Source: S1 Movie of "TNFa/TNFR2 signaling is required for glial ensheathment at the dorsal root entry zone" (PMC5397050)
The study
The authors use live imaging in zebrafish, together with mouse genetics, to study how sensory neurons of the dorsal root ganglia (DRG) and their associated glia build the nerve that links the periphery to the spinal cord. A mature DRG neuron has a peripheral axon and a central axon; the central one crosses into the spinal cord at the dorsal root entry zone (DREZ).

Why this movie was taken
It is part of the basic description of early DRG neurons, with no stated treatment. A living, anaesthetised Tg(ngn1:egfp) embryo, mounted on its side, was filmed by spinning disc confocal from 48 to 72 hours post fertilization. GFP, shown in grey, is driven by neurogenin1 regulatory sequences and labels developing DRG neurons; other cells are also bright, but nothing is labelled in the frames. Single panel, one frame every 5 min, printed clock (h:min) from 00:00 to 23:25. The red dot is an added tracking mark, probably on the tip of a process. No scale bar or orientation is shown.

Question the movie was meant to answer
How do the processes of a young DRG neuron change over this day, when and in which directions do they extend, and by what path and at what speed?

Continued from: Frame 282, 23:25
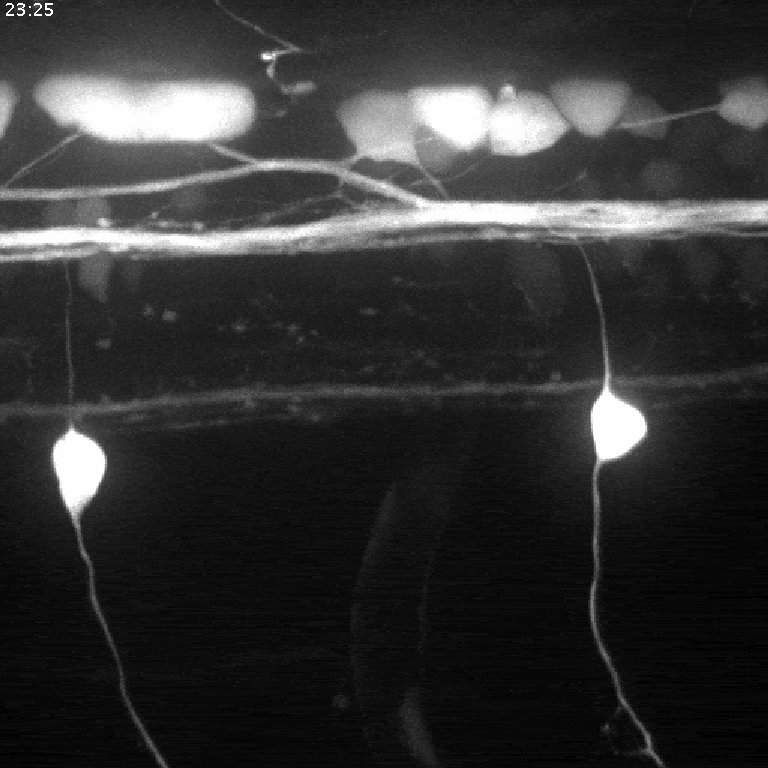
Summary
A young DRG neuron links skin to spinal cord by growing two opposite axons, each guided by a growth cone that probably probes with actin and is consolidated by microtubules. At 00:00 the cell has a ventral process and a blunt dorsal tip. It withdraws the ventral process by 00:30, then regrows it by 02:05 as the probable peripheral axon. A dorsal probe at 01:10 fails. From 02:20 the neuron extends one dorsal process, its probable central axon, while a competing spike shrinks. The growth cone reaches the dorsal tract by 05:00–05:05, stalls there as a swollen bulb until 05:30, then disperses among the tract's ventral fibres by 05:40, suggesting that it entered and joined Rohon-Beard axons. The connection then persists to 23:25 while soma and junction shift together. The peripheral axon makes and loses side twigs, and the soma repeatedly changes shape without visibly dividing. A neighbouring DRG neuron also has a process reaching the tract and a ventral axon, suggesting a shared developmental plan, and another growth cone, of hidden origin, advances just above the tract from about 09:45.

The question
The movie answers this partly. Directions and order are clear: a ventral process is present at 00:00, retracts by 00:30 and regrows by 02:05, and dorsal growth becomes sustained only from about 02:20. Dorsal growth comes in bursts: the gap, roughly one soma length, is just over half crossed by 03:40 and closed by 05:00–05:05. Its path is nearly direct, with a slip after 03:10, a bend, a pause around 03:55–04:20 and a stall at the tract. The net rate is about a third of a soma length per hour; if the DREZ lies about 18 µm from the soma, as measured elsewhere (PMC6362287), that is very roughly 5 µm per hour. The ventral axon grows faster, reaching about two and a half soma lengths beyond the soma by 03:40, before leaving view. Without a scale bar, absolute speeds stay approximate. Onward growth along the cord is hidden by the tract, though the patch at 05:35–05:40 and the oblique bend at 15:30 and 23:25 suggest turning.

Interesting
First, the central growth cone swells and stalls at the tract's edge for about half an hour, then disperses into it within about 10 minutes. It could be building an invasive, actin-rich structure there, as described for other zebrafish pioneer axons (PMC6362287). I am confident of the stall and dispersal but unsure of their cause. Imaging an actin reporter with a labelled cord boundary, and perturbing actin or matrix proteases locally, would test this.

Second, filopodial tufts come and go along the established peripheral axon, including at 09:30, 15:30 and 23:25; even the longest-lived visible fork, from 11:30, lasts under two hours. They could be travelling actin waves, failed branches or a following axon. I am confident that they are transient but not of their mechanism. Single-cell labelling with actin and microtubule reporters at shorter intervals would separate these.

Third, the soma bulges to one side while both axons leave near its flatter edge (15:30, 23:25). It could be preparing to become pseudounipolar or be squeezed by glia. Confidence is low, because the shape fluctuates and the axon bases stay apart. Longer imaging with labelled glia, and glial ablation, would test both.

